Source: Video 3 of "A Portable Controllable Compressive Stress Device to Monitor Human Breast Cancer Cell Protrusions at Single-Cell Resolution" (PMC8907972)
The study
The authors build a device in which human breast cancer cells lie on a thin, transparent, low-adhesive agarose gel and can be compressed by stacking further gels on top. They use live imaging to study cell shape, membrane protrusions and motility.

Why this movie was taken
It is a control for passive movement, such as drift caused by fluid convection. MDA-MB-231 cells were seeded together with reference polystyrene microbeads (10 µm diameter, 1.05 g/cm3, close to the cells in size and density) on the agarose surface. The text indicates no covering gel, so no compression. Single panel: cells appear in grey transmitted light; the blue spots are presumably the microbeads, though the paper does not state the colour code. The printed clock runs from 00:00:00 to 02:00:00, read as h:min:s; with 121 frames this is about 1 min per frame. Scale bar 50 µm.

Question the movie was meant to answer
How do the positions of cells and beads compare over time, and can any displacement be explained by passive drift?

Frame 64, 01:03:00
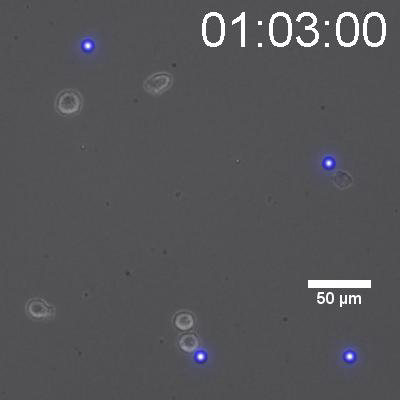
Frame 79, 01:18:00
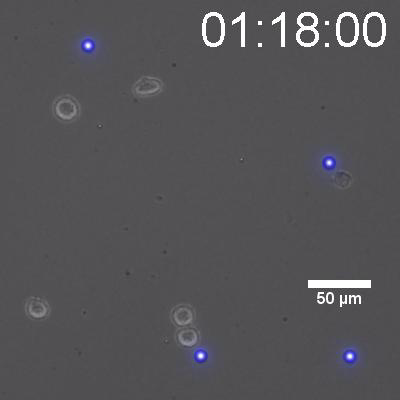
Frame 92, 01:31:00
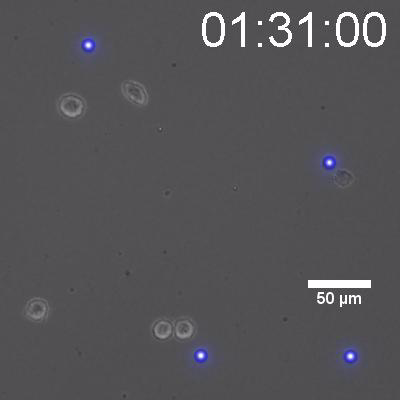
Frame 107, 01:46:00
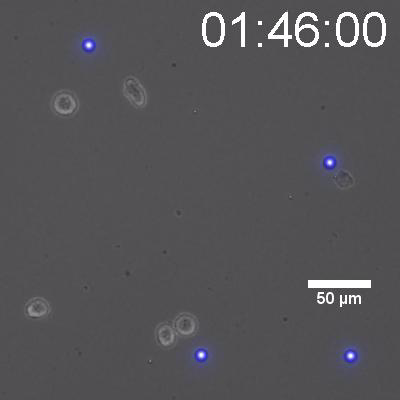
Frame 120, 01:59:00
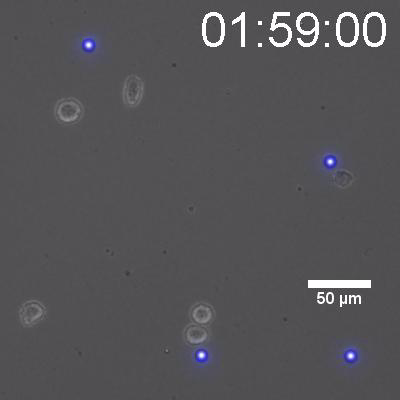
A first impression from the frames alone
A vigorously blebbing cell stays pinned to one spot for about 55 minutes on a supposedly non-adhesive gel. Seen in frames: the lower-left cell dwells near its start until about 54 min. It makes one excursion of roughly 6 µm at 27-30 min and returns. At 54-61 min it moves to a second site. In the sampled frames from 61 to 116 min its centre stays within about 1 µm of that site, apart from a larger shift at 72 min while it is bilobed. It keeps changing shape throughout and then moves again by 119 min. Established knowledge: a free cell of this size near a surface should diffuse on the order of 2 µm per minute. Inference: the cell is held by a patch of adhesion, a membrane tether or a dent in the gel, and its step is a release and re-capture. This reverses the notes' reading of 'contraction without grip': during dwells the cell may be gripped too well rather than too poorly.

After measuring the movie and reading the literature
A blebbing cell held in place, then hops
On a gel meant not to hold cells, one blebbing breast cancer cell of four tracked objects stayed within about 1-2 µm of one spot for 57 minutes after hopping there, so something probably held it; what held it is untested, and the beads used as controls did not move relative to one another.

What cannot be tested comes first. No fixed cell, contact image, gel profile or adhesion block exists in these data, so the cause of the dwell is open.

The dwell itself is real, in one of four tracked objects. With bead creep removed, the lower-left cell stays around one place from frame 62 to 118 with an SD of about 1 µm per axis, and its mean squared displacement levels off at 4-6 µm². Its longest stay beats every shuffle of its own steps at four radii. Against the harder null, built only from steps inside the dwell and cleared of tracking noise, its spread is 1.44 µm where 2.88 is expected (p=0.005). The window was picked after the fact, so that p value is optimistic. Suspended specks wander while gel-fixed specks do not, so the method sees both outcomes. Neighbours move independently, which excludes flow and stage motion.

The first hour is less tidy than first described: several excursions of up to 5-7 µm, each returning, and its last 20 frames alone are not distinguishable from diffusion by the noise-cleared test (p=0.14). The move between sites is 12.9 µm.

The cell does not fall quiet. Shape change is 4.0 in the first dwell, 3.89 in the second and 4.33 in the move. Blebbing is moderate; the top-middle cell deforms more.

The others differ. The top-left cell is confined in a wider zone. The top-middle cell is uncertain. The pair is not confined, which speaks against a general rule. Video 2 suggests dwells but has no fixed reference.

Something probably holds the lower-left cell. All four beads stay fixed relative to each other to within 0.35 µm over two hours, although a free bead should jiggle about 2 µm per minute by calculation. By inference they are stuck or sunk, so immobility is ordinary on this gel, and the beads could not have reported gentle drift. Serum in the gel could make it sticky, but adhesion, dent and tether are not separable. 'Held' is supported for one cell; 'gripped by adhesion' is untested.

The paper reports speeds and still beads, not dwells. The nearest opened work already links weak adhesion to blebbing motility in two dimensions. What remains is one well-measured example and a caution about a control.

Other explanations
1. Free Brownian motion: rejected for LL dwell 2. ~2%.
2. No hold: blebs cancel and the cell has no grip. A free cell should still diffuse thermally, so this alone does not explain the plateau, but that expectation is calculated, not measured on a free cell or bead here. ~20%.
3. Hold by weak adhesion (~25%), dent or slow sinking in soft gel (~25%), tether (~20%): not separable. For a dent: TL, round and stepping ~2.5 µm/min, is confined in a wider zone. Against: the paper's conforming-gel images are of compressed cells, and no dent is seen. For a tether: returns; against: no strand visible at 0.8 µm/px.
4. Convection or stage artefact: rejected; steps of different objects uncorrelated (|r| <= 0.09), beads still. <2%.
5. Repeated frames in Video 3: rejected; frame differences uniform 0.76-0.98. <1%.
6. Selection of the stillest of four objects: contributes to interest but not enough to explain a stay longer than every shuffle at four radii. ~5%.

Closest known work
Nearest: PMC4749172 (opened, passages). Its text says non-adherent blebbing Walker cells migrated efficiently only between two pieces of glass, while a weakly adherent blebbing subline moves on 2D. Same: whether weak adhesion governs blebbing motility on a 2D surface. Different: no agarose and, in the passages read, no dwell or confinement analysis. 
PMC12994749 (opened, passages): model of adhesion-free blebbing with constant contractility, MSD plateaus. Same: flat MSD while blebbing. Different: simulated T cells, plateau from no grip rather than a hold.
PMC9337749 (opened, passages): review; non-specific friction as coupling.
PMC5906457 (opened, passages): blebbing melanoma cells on uncoated glass, positions not analysed in passages read.
Not opened: PMC10514059, PMC12019219 (listings).
Left as new: one measured dwell-hop-dwell track on bare agarose, and the remark that the control beads look stuck. Searches cover titles and abstracts only, so absence is weak evidence.

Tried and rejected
A check: wrong coordinates and failed bead tracking; discarded, redone in a check. 'Dead cell' beside a bead lost in 44 of 121 frames, so not used as an immobile-cell control. Mark left at site 1: inconclusive, halo overlaps. Bleb direction as predictor of the move: no rule; bleb right while the cell went left at 52-60, lower-left with a lower-left move at 117-121. Step size vs shape change in dwells: weak (r 0.24, 0.34). Noise-cleared null: no power for TM (slope ~0) and not significant for LL frames 35-54 (p=0.14); pair not confined. An earlier draft counted TM and Video 2 as support; both are now downgraded.

